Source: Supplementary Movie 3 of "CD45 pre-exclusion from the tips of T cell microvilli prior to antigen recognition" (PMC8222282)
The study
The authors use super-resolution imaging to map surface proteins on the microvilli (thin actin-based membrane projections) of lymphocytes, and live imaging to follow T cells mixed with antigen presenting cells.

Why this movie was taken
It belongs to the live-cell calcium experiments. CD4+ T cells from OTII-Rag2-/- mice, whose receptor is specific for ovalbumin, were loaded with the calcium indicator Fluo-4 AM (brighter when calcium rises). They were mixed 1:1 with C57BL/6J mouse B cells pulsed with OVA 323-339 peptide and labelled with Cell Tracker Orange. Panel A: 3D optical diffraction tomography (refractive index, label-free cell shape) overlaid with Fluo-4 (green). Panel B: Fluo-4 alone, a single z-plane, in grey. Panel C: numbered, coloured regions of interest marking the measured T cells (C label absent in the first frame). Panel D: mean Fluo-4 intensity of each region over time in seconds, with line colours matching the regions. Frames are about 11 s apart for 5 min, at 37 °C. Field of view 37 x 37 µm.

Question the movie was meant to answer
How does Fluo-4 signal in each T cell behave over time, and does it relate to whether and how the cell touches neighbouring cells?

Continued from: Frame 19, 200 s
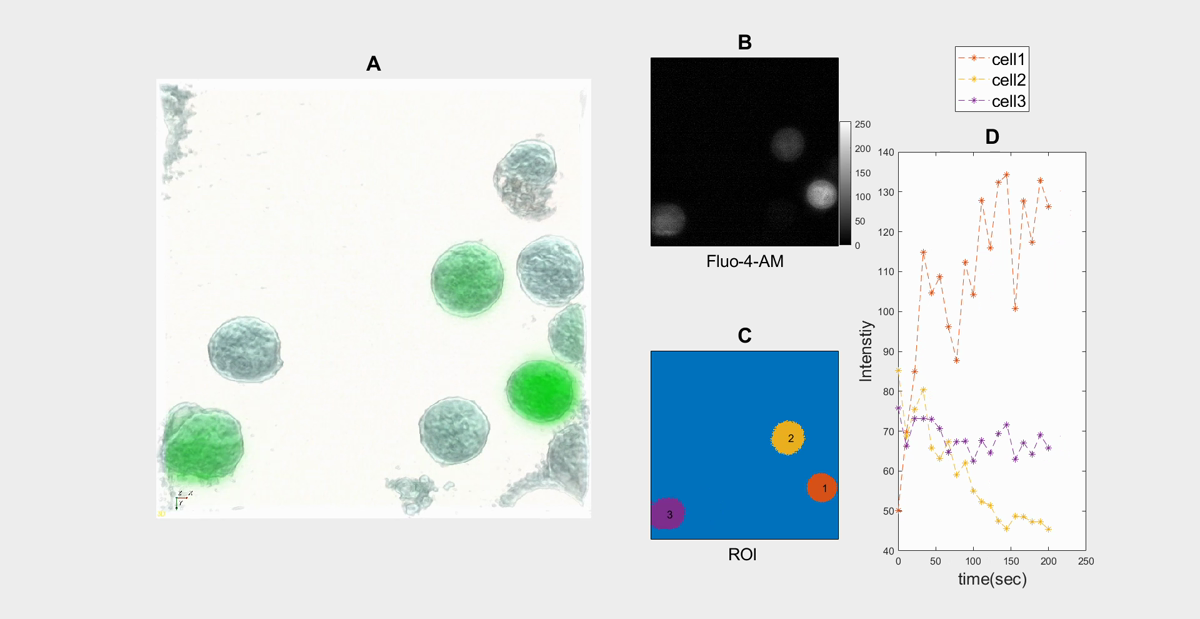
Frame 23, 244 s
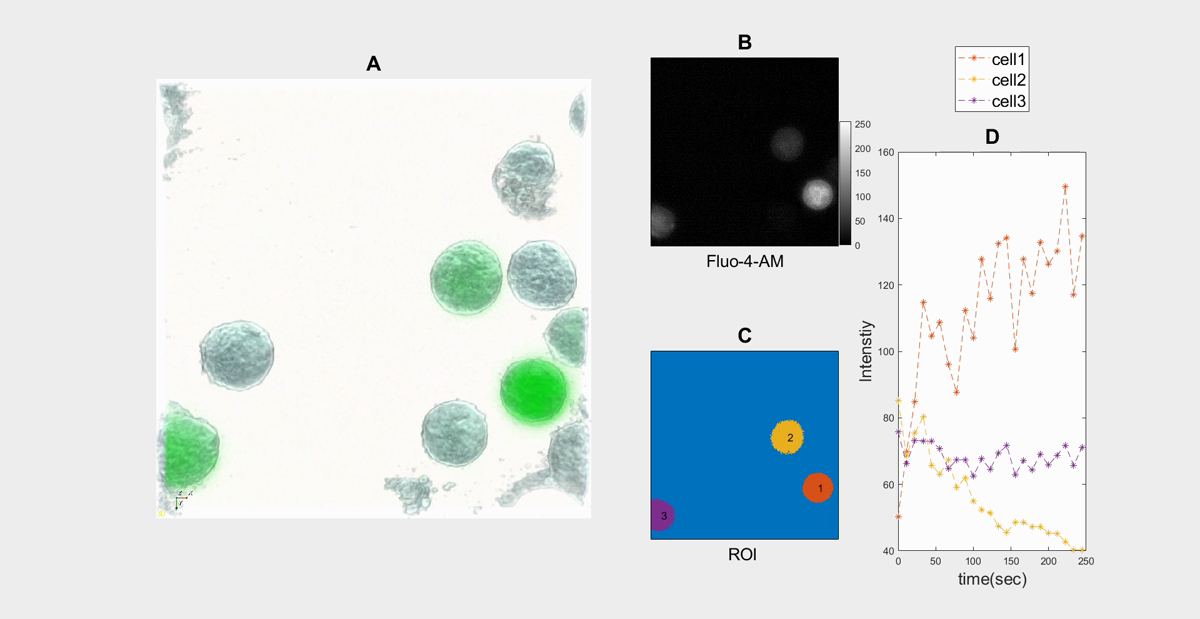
Cell 1 sustains a strong calcium response, reaching its highest point without a visible synapse. Its mean Fluo-4 climbs from 126 to 150 at 222 s, falls to 117 and recovers to 135, about 2.7 times its start. Cell 3 swings the same way by 4–7 units, so focus may account for much of the fluctuation, but continued Orai1 entry best explains the high level. At 222 s cell 1's outline meets the Fluo-4-positive edge cell, and the two then part by about 0.7 µm. The touch and the peak coincide once, which does not show that one causes the other. The gap to the edge cell with the process widens to about 1.3 µm at 233 s while the signal stays high, so contact there is not continuously needed. The diagonal neighbour, about 1.5 µm away, raises small points toward cell 1 at 233 s without reaching it.

The probable B cell leaves the edge cell by 211 s and drifts to about 0.3 µm from cell 2, yet cell 2 dims to 40. Calling 46 its resting level was premature; calcium decline, bleaching or dye loss remain possible.

Cell 3 slows at the field boundary and keeps a thin, pale lobe on the side facing its former neighbour; its mean (66–72) now samples only part of the cell.

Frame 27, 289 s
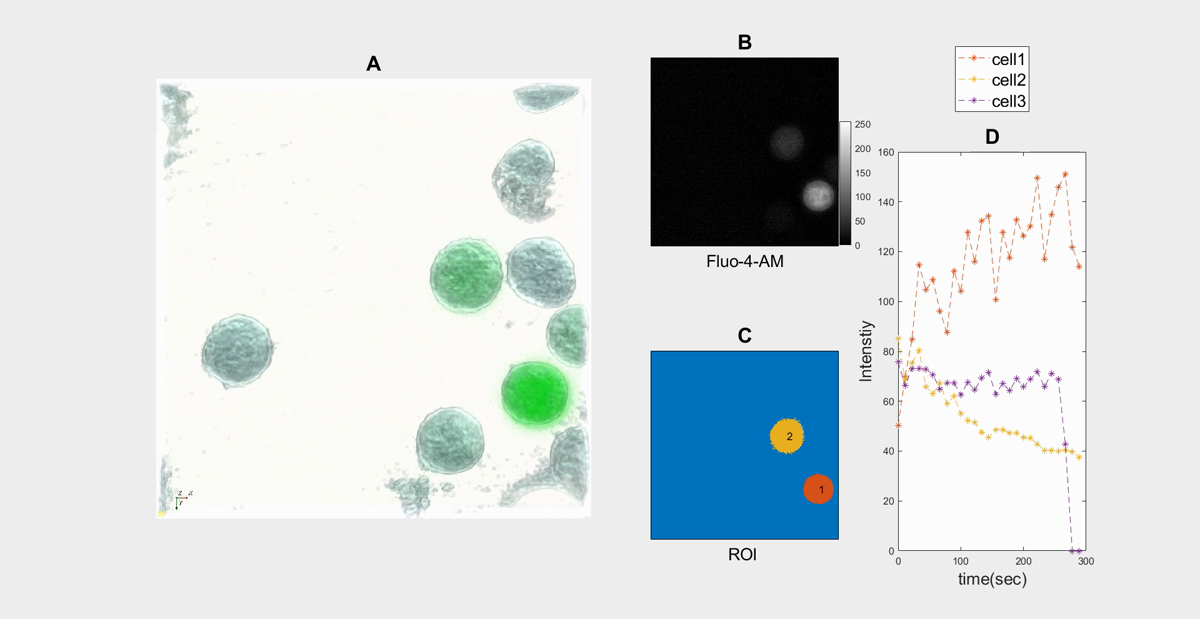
Cell 1 drives its calcium signal to another peak and then partly falls back. Its mean Fluo-4 climbs from 135 to 151 at 267 s, then falls to 114, still about 2.3 times its start. Reduced entry or release with continuing SERCA and PMCA pumping could explain the fall, but earlier troughs all rebounded, so it does not establish termination. Cell 2 stays near 40, arguing against lamp change; with cell 3 leaving, the shared focus-like swings can no longer be checked. Cell 1's outline meets the Fluo-4-positive edge cell again at 267 s and is nearly 1 µm clear by 278 s. Cell 1 stays round and raises one small point away from the diagonal neighbour, which remains about 1.5–2.3 µm away.

The probable B cell lies between two Fluo-4-positive cells: it touches the edge cell again, mainly from 256 s, and comes within about 0.3 µm of cell 2. Neither brightens; cell 2 ends at 38.

Cell 3 leaves the field, so its drop to 43 and then zero reflects lost measurement, not calcium loss.

Overall, only cell 1 shows a large sustained rise, without a visible synapse; nearness and narrow touch were insufficient for cell 2, and a wider touch for the edge cell. This movie therefore does not reveal cell 1's trigger.

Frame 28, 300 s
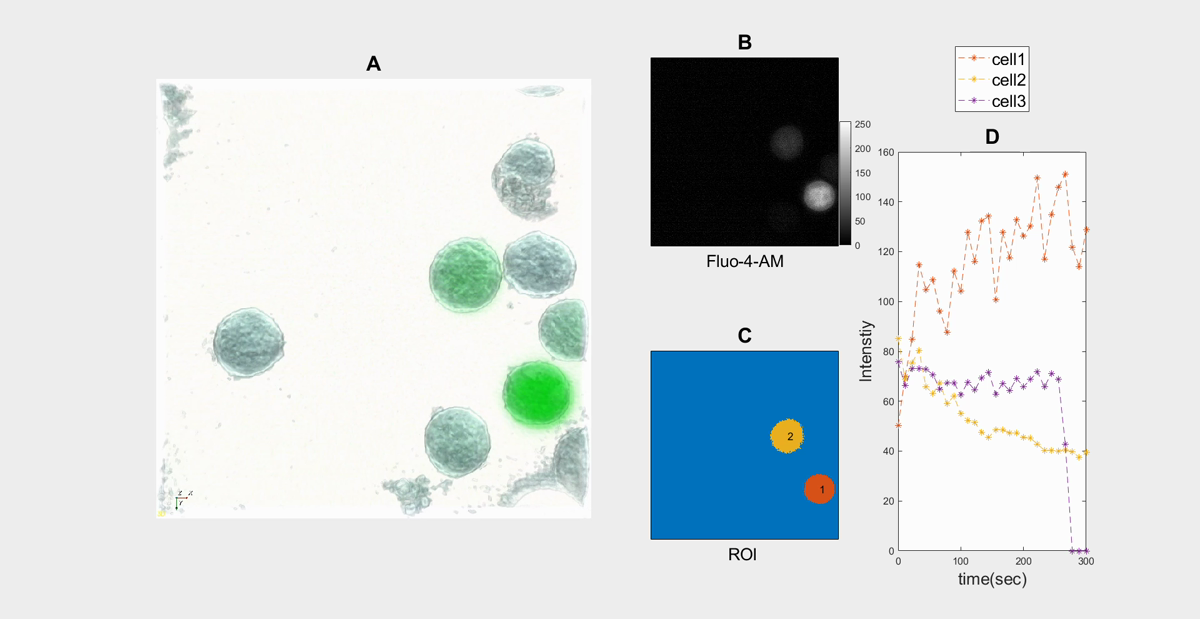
Cell 1 reverses its latest fall and ends the movie with its calcium still raised. Its mean Fluo-4 climbs from 114 to about 129, roughly 2.6 times its start, so this dip was another trough, not termination. Cell 2 gains only about 2 units, so a lamp change is unlikely, though focus may contribute. Orai1 entry probably continues to support the plateau. Cell 1 remains round and about 2 µm from the diagonal neighbour. The Fluo-4-positive edge cell shifts inward beside cell 1 but stays nearly 1 µm from it, with no visible contact.

The probable B cell detaches from that edge cell, closes the remaining gap to cell 2 and now touches it along a narrow stretch of about 1.5 µm. Cell 2 stays near 40, but recording stops too soon to exclude a delayed response to this second touch.

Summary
An OTII T cell tests other cells with its receptor. From other work, a match with peptide–MHC II triggers PLCγ1, ER calcium release and Orai1 entry, which Fluo-4 reports.

Cell 1 raises its mean Fluo-4 from 50 to 115 by 33 s, dips to 88 at 78 s, then keeps an irregular, rising plateau with peaks near 134 (144 s), 150 (222 s) and 151 (267 s), ending near 129. Continuing Orai1 entry probably supports the level. From about 89 s cell 3 swings in step with it, so many single peaks are probably optical. The cell stays round with no flattened synapse.

Cell 2 fades from 85 to about 40, touching a Fluo-4-negative neighbour, a probable B cell, narrowly at 56–67 s and again at 300 s. Between those touches this neighbour presses against a weakly Fluo-4-positive edge cell (133–200 s), which dims. Cell 3 stays between 62 and 76 while moving and changing shape, until it leaves after about 256 s. The diagonal neighbour of cell 1 carries faint Fluo-4, brightens modestly at 89–144 s and is probably a T cell.

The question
The movie answers this partly. It clearly shows three different signals: a sustained rise in cell 1, a slow decline in cell 2 and a nearly flat trace in cell 3. It does not link a rise to contact. Cell 2's first touch brings none, and its second comes too late to judge. The edge cell's wider contact brings none either. Cell 3 passes within about 0.6–1.6 µm of a Fluo-4-negative cell, without clear contact or response (44–178 s). Cell 1 repeatedly approaches or touches the Fluo-4-positive edge cell (22, 111, 133–144, 189, 222 and 267 s), but that is probably a T cell, and an earlier or hidden B-cell contact remains possible. Individual microvillar contacts and B-cell identity cannot be confirmed.

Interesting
1. Cell 1 sustains raised calcium while round and without a visible synapse. Roundness does not exclude engagement: in a companion movie of one antigen-pulsed pair, a touching T cell stays round while its signal climbs from about 27 to 135 in 67 s. Contacts under 0.5 µm can support antigen-dependent signalling (PMC10036606), and T cells also show calcium signals without specific antigen (PMC5747518). The rise is fairly certain; its cause is not. Membrane-labelled B cells in a wider field, with unpulsed B cells and an Orai1 blocker, would help.

2. Cell 2 loses about half its signal, mostly by 144 s. In the companion movie with unpulsed B cells, both T cells lose about 40% over 300 s, so cell 2's decline needs no antigen response. Calcium relaxation, dye loss, bleaching or focus could contribute. A ratiometric dye and a final ionomycin calibration would separate these.

3. Cell 3 moves about 5 µm between 178 and 200 s with little calcium change. A thin protrusion suggests crawling, but an unmeasured dim cell left by the same side earlier, so flow is a serious alternative. My confidence is low to moderate. Beads or fixed cells would reveal flow, and actomyosin inhibitors would test active movement.

